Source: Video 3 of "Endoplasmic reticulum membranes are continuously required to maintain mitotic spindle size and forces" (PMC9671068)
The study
The authors film living early Drosophila embryos, in which many nuclei divide in a shared cytoplasm, and use microinjected proteins to arrest the cell cycle or perturb the ER, to ask how ER membranes behave in mitosis and whether they matter for the spindle.

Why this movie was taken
It is one of the photobleaching (FRAP) experiments on ER membranes. The embryo expresses GFP-tagged Rtnl1, an ER membrane-shaping protein, and was injected with 40 mg/ml UbcH10 C114S, a dominant-negative ubiquitin-conjugating enzyme, to arrest it in metaphase. One channel, dark signal on a light background; spindles and chromosomes are not labelled. A single plane was imaged every 0.5 s, 200 frames; the printed clock (seconds) runs from 0.0 to 99.5. The first frame is before bleaching; a laser bleaches small circular regions at the second time point. In these experiments, regions at a spindle pole or at the equator were bleached, at different nuclei; this movie's sites are not marked in the frames seen. Scale bar 10 µm.

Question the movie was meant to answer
How does Rtnl1–GFP signal in the bleached regions behave over time in metaphase-arrested embryos, and does it differ between pole and equator?

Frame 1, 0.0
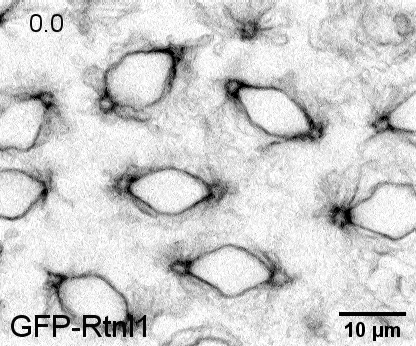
Each mitotic spindle in this shared cytoplasm sits inside its own wrapping of ER. Drosophila syncytial divisions are semi-closed: the nuclear envelope opens mainly near the poles, while layers of membrane persist around the spindle. Rtnl1 inserts hairpins into the ER bilayer and favours highly curved membrane, so GFP-Rtnl1 reports where that ER lies. It outlines lemon-shaped compartments whose unlabelled interiors, presumably holding spindle microtubules and chromosomes, largely exclude ER. Rtnl1 is densest at the pointed ends, where several poles show a small ring around a paler core, probably ER encircling a centrosome. Strands fan out from some poles, consistent with ER drawn along astral microtubules, though microtubules are not labelled. The equatorial envelope is a thinner line, and a faint ER network fills the cytoplasm between spindles.

UbcH10 C114S blocks the ubiquitination by which the APC/C marks cyclin B and securin for destruction, so spindles should hold in metaphase. The bipolar, unelongated outlines fit that arrest, but a single frame cannot prove it. Nothing is bleached yet. The bleach will ask whether the Rtnl1 concentrated at poles is held there or exchanges with Rtnl1 in surrounding ER, for instance by diffusing through continuous membrane, and whether the equatorial envelope exchanges at a different rate.

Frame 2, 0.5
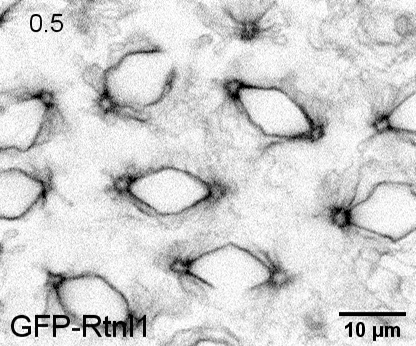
The laser has destroyed GFP fluorescence at one site of each kind, leaving dark Rtnl1 that should still sit in intact membrane. One spindle has lost the label from a whole pole, including the dense Rtnl1 at its tip and the adjoining envelope. A second has lost it from one side of its equator, a gap of roughly 5–6 µm. Sudden loss confined to two spots fits bleaching rather than ER breaking or retracting: the remaining envelope has kept its course and both spindle compartments their shape.

The labelled envelope stops abruptly at each gap, so little Rtnl1 has crossed the borders in under half a second. Each spindle carries its own reference: the opposite pole and the opposite equatorial side remain labelled. Any returning signal must come from unbleached Rtnl1 moving in, probably by diffusion along connected ER or with moving membrane. The pole has more Rtnl1 to replace, so recovery must be judged against each site's starting level.

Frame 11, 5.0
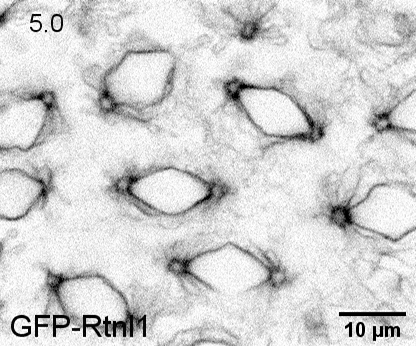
Unbleached Rtnl1 is moving back into both bleached sites, mainly along the spindle envelope itself. At the bleached pole, label advances from both cut ends, and by 5.0 s a thin, faint line joins them around the corner. At the equator, the labelled ends also creep toward each other, but the middle of the gap is still nearly empty. Filling from the edges inward fits lateral diffusion through continuous ER membrane; supply mainly from the surrounding cytoplasmic network should have filled the gap more evenly. A micrometre or two in about 4.5 s is plausible for diffusion of a membrane protein. The envelope resumes a smooth course without deforming the spindle compartment, which supports intact membrane beneath the bleach.

The closed outline is not full recovery: the dense Rtnl1 at this pole has not returned, while the opposite pole remains dense. Rebuilding that accumulation probably needs much more Rtnl1 to arrive, so a pole–equator comparison of rates is still premature.

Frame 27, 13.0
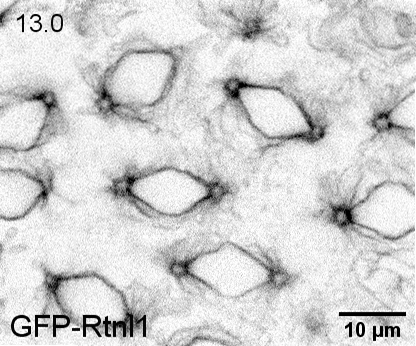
Unbleached Rtnl1 has now bridged the equatorial gap, so the cut envelope reads as one continuous, though still thin and faint, line from about 9.5 s and clearly by 13.0 s. The two labelled ends kept converging and the middle was the last part to gain signal, which strengthens the case for lateral diffusion through connected membrane. The refilling suggests an effective diffusion coefficient of about 0.3–0.4 µm²/s, a rough value for one site but plausible for an ER membrane protein.

At the bleached pole, the envelope around the corner has become more distinct, and faint label now lies just outside it. The donors pay for this: envelope on either side of the polar bleach has lost about a fifth of its Rtnl1 signal since the bleach, beyond general fading, while the far end of the same spindle has kept its own. Both sites have regained roughly a third of what they lost. The dense polar ring is still missing because the pole began with more Rtnl1, not because its fractional refilling lags. The spindle compartments have not elongated, consistent with continued metaphase arrest.

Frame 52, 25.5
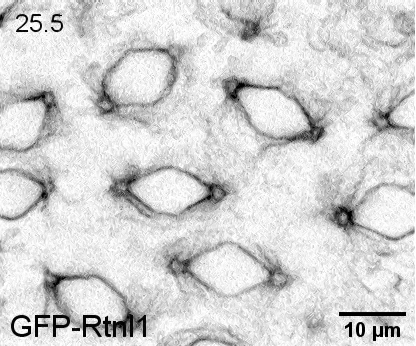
Rtnl1 keeps refilling both sites, but now by gradual thickening rather than by an advancing edge. With the gaps bridged, the concentration difference along the envelope is shrinking, so net flow should slow. By 25.5 s each site has regained nearly half of the Rtnl1 it lost. The equatorial line has become more even, yet it still carries only about 70% of the signal on the unbleached side of the same equator, so it is far from restored.

At the bleached pole, the envelope around the corner is clear and faint label persists just outside it, yet no dense ring has formed. That pole too carries about 70% of its partner's signal. The two sites are therefore keeping pace, and nothing here calls for a special barrier or a trapped polar pool: the pole looks emptier mainly because it started denser. The reference is fading as well. This spindle's unbleached pole has dimmed slightly, nearly as much as other unbleached poles, so imaging bleach explains most of it and both recoveries need correcting for it. No spindle compartment has elongated, so metaphase arrest still holds.

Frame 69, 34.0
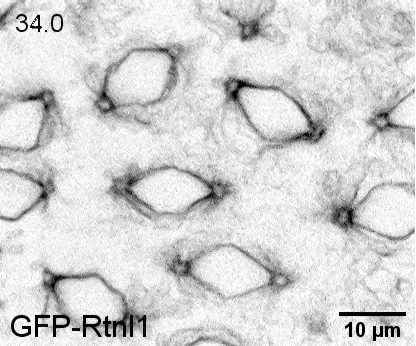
Rtnl1 is still returning to both sites, with no sign of a plateau yet. Each has now regained a little over half of its loss, the pole about 57% and the equator about 50%. Around the bleached pole the envelope is now a firm line, and label just outside the corner has gathered into a compact spot with a hint of a small, pale-centred ring by 34.0 s. This is probably Rtnl1 re-entering the ER around the centrosome, though it still falls short of the dense ring at the opposite pole. The equatorial line stays continuous and thickens slowly, but it remains paler than the unbleached side.

The reference pole looks slightly darker again, so part of its paleness at 25.5 s was probably focus. Elsewhere one unbleached pole resolves into a clearer ring while another loses its ring, which suggests polar ER shifting through this single plane. Polar recovery therefore needs averaging over several frames. Spindle compartments remain unelongated, consistent with sustained arrest.

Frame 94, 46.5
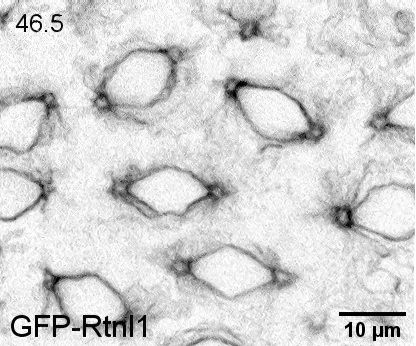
Unbleached Rtnl1 has now repopulated enough of the ER around the bleached pole to show its architecture. The spot just outside the envelope's corner has resolved into a small ring around a pale core, probably ER around the centrosome, and it persists from about 42.5 to 46.5 s. The ring remains paler than the dense one at the opposite pole, at roughly four fifths of its signal. Unbleached poles also sharpen into rings, so focus may contribute.

The equatorial envelope has also gained over this interval and now stands at a similar four fifths of its unbleached side. Both sites have regained about 60% of their loss, so pole and equator are still recovering together.

Polar ER is itself restless: strands fanning from an unbleached pole shift and become more distinct within seconds, perhaps following dynamic astral microtubules. One spindle's envelope also develops a shallow inward kink near its equator, about 0.4 µm deep, showing that the membrane flexes locally. Pole-to-pole lengths hardly change, consistent with continued arrest.

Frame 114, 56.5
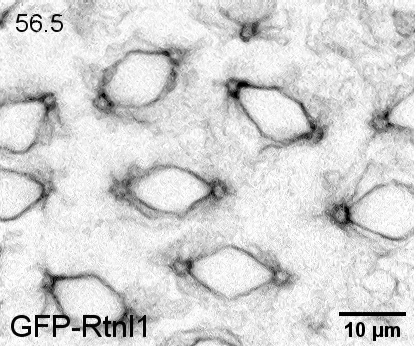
Rtnl1 exchange at both bleached sites has slowed enough that this ten-second interval adds little. Each stays at about 60% of its lost signal. The small ring outside the bleached pole's corner persists, so it is unlikely to have been a passing focus effect, but it remains paler than the opposite pole. The bleached equatorial side is likewise still paler than the unbleached side. Since both sites fall short alike, the shortfall probably reflects general slow movement of Rtnl1 through ER membrane and local depletion of the neighbouring donors, rather than something peculiar to the pole.

The membranes remain mobile within this steady arrangement. The shallow kink in one spindle's equatorial envelope persists for several seconds, varying in depth, and then largely smooths out by about 56.5–58 s, so the envelope flexes reversibly, perhaps as forces from spindle or astral microtubules fluctuate. ER strands fanning from an unbleached pole stay recognisable throughout while bending and shifting slightly, as membrane held along a changing but lasting support, probably astral microtubules, might do. Pole-to-pole lengths barely change, consistent with continued metaphase arrest.

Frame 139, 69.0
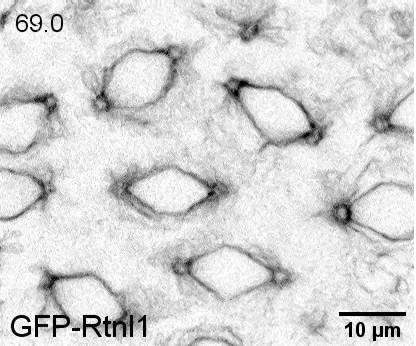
Rtnl1 is still trickling back to the bleached pole. Over these 12.5 s its signal rises although unbleached poles hold steady or fade, and it reaches nearly 70% of the loss regained and about 90% of its partner's signal. The equatorial envelope gains little, standing near 65%, a difference within the scatter of one site. The small polar ring persists. Exchange is therefore slow but not finished, and polar Rtnl1 is being replaced rather than held fixed.

The membranes keep rearranging meanwhile. At one unbleached pole the dense ring, about 2 µm across, blurs around 60–66 s and regains its pale core by 69.0 s, which centrosomal ER drifting through the focal plane could explain. Its long astral strands persist, as expected on lasting supports. Beside another spindle's equator, an ER strand already continuous with the envelope nearer the pole closes up against it by about 63 s, leaving a short tail at a small peak, so outer membrane may be tethered or connected there. Spindle compartments do not elongate, consistent with continued arrest.

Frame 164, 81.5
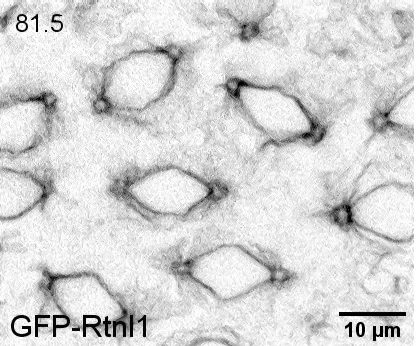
Rtnl1 redistribution is now nearly level between bleached sites and their partners. The bleached pole matches its partner in average signal, though its densest membrane is still slightly paler, and the bleached equatorial side reaches more than 90% of the unbleached side. Part of this convergence is the partners fading, by imaging and perhaps by giving up Rtnl1. Corrected for fading, about 65–70% of the loss has been regained at the equator and slightly over 70% at the pole.

The polar ER still changes shape. Several unbleached poles resolve into small rings around pale cores, while one ring becomes more angular and uneven, thicker on its spindle-facing side. Small focal shifts could produce part of this. Long strands between two neighbouring poles bend yet survive throughout, as expected on lasting astral supports.

The inward kink seen earlier returns at the same equatorial place at about 73–79 s and flattens by 81.5 s, so that stretch of envelope is pushed or pulled repeatedly. Beside another equator the outer strand stays joined to the envelope, while the adjoining flank fades and broadens, probably tilting through the plane. Spindle compartments do not elongate, consistent with sustained metaphase arrest.

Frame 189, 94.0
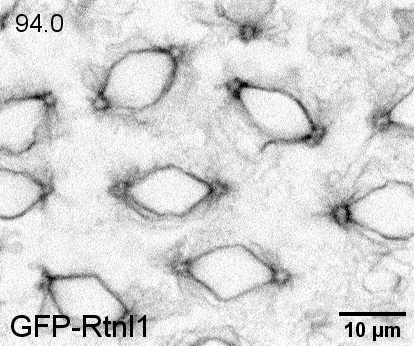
Rtnl1 still rises slightly at the bleached pole, chiefly at its tip, which reaches nearly four fifths of the loss regained, while the equator shows no clear gain. Each site is now about level with its unbleached partner. The bleached pole has therefore rebuilt its enrichment relative to that partner, although both poles are fainter than they began. Rtnl1 can leave and re-enter polar ER while the polar concentration is maintained.

The ER is steady in plan but not rigid. Strands fanning from one unbleached pole toward its neighbour keep bending and changing contrast, while the dense ring at their base persists, as expected if membrane stays anchored around a centrosome as astral microtubules turn over. That spindle's envelope ripples slightly on one flank without breaking. On another, a membrane tail remains attached beside the equator and comes to run in line with the envelope, while the adjoining flank stays faint and diffuse, as it had become earlier. Membrane tilting out of this single plane could explain that as well as real rearrangement.

Pole-to-pole lengths still do not increase clearly, consistent with sustained metaphase arrest.

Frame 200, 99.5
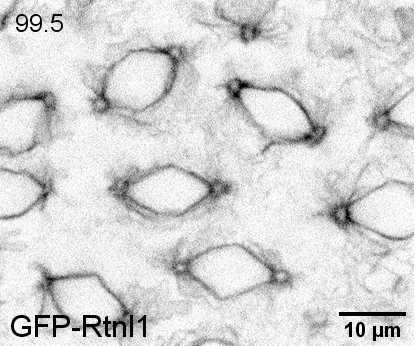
Rtnl1 ends the movie with no clear gain at the bleached pole over these last 5.5 s and a rise at the equator too small to trust. About three quarters of the loss has returned at the pole and 70–80% at the equator, after correction for fading, and each site is about level with its unbleached partner. Much of the Rtnl1 is therefore mobile at pole and equator alike, with half regained in about 25–35 s, and a pole rebuilds its ring while exchanging its Rtnl1. With one site of each kind and some clipped signal at the pole before bleaching, small differences between the sites cannot be judged; that needs normalised curves from many spindles.

Small rearrangements continue. The ripple on one spindle's flank straightens by about 95 s. Beside the pole-bleached spindle, an outer ER strand that has been present throughout becomes more distinct from the envelope again from 95.0 s, through movement or a focal shift. The flank near the attached tail stays a broad, diffuse band. No compartment elongates clearly across 99.5 s, consistent with sustained metaphase arrest.

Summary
In each metaphase spindle of this shared cytoplasm, ER envelops the spindle compartment and gathers at the poles, often ringing a pale core that is probably a centrosome. GFP-Rtnl1 marks this membrane, thin at the equator and dense at the poles (0.0 s). At 0.5 s, bleaching darkened one pole and part of another spindle's equator. Label re-entered from the cut ends: a faint line rounded the polar corner by 5.0 s, and the equatorial gap was bridged by 13.0 s, while envelope beside the polar bleach lost about a fifth of its signal. This points to Rtnl1 diffusing through continuous ER, at roughly 0.3–0.4 µm²/s. Both sites regained about a third of their loss by 13.0 s, nearly half by 25.5 s and about 60% by 46.5 s, when a small polar ring was clear again. Recovery then slowed but continued at the pole, and both sites were about level with their unbleached partners by 81.5–94.0 s. Strands and envelopes kept flexing, yet no spindle compartment clearly elongated, as expected if UbcH10 C114S blocks APC/C-driven destruction of cyclin B and securin.

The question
Largely answered for one site of each kind. Rtnl1 returns at pole and equator over tens of seconds, half regained in about 25–35 s and roughly three quarters by the end after correction for fading. The frames at 0.5, 5.0 and 13.0 s show edge-inward filling; 46.5 s shows the polar ring returning; 81.5 to 99.5 s show each site matching its partner. I find no clear difference between pole and equator: the pole looked emptier for longer because it began with more Rtnl1. Some polar signal was clipped before bleaching, which flatters polar recovery slightly, and focus varied. Normalised curves from many spindles are needed to exclude a small difference.

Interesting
First, the pole keeps its Rtnl1 enrichment although its Rtnl1 exchanges. In the study's companion movie of arrested embryos, a lumenal ER marker regained half its polar signal in about 4 s and nearly all by 25 s. Polar ER is therefore well connected, and the slow step is probably Rtnl1's own movement in the membrane. Rtnl1 recovered at a similar pace in the interphase movie. Related Rtn4 forms oligomers of about five copies (PMC10373298), which might slow it. Astral microtubules are needed to place Rtnl1 at poles (PMC6932760). I am moderately confident; bleaching a non-curving ER membrane protein at the same pole would test whether Rtnl1 is unusually slow.

Second, an unbleached envelope kinked inward near its equator, deepest at about 46 s, largely smoothed by about 58 s, and kinked again at the same place at about 73–79 s. Microtubules or neighbouring membrane may push or pull on it. The kink is clear, its origin a guess; imaging with labelled tubulin in several planes, then acute depolymerisation, would test this.

Third, an ER strand beside another equator joined the envelope nearer the pole from the start. The fork between them closed by about 63–69 s, leaving a short tail to 99.5 s. Outer ER may be zippering onto, or tethered to, the envelope. I have low confidence from one plane; electron microscopy, or bleaching the tail and watching for exchange, would help.

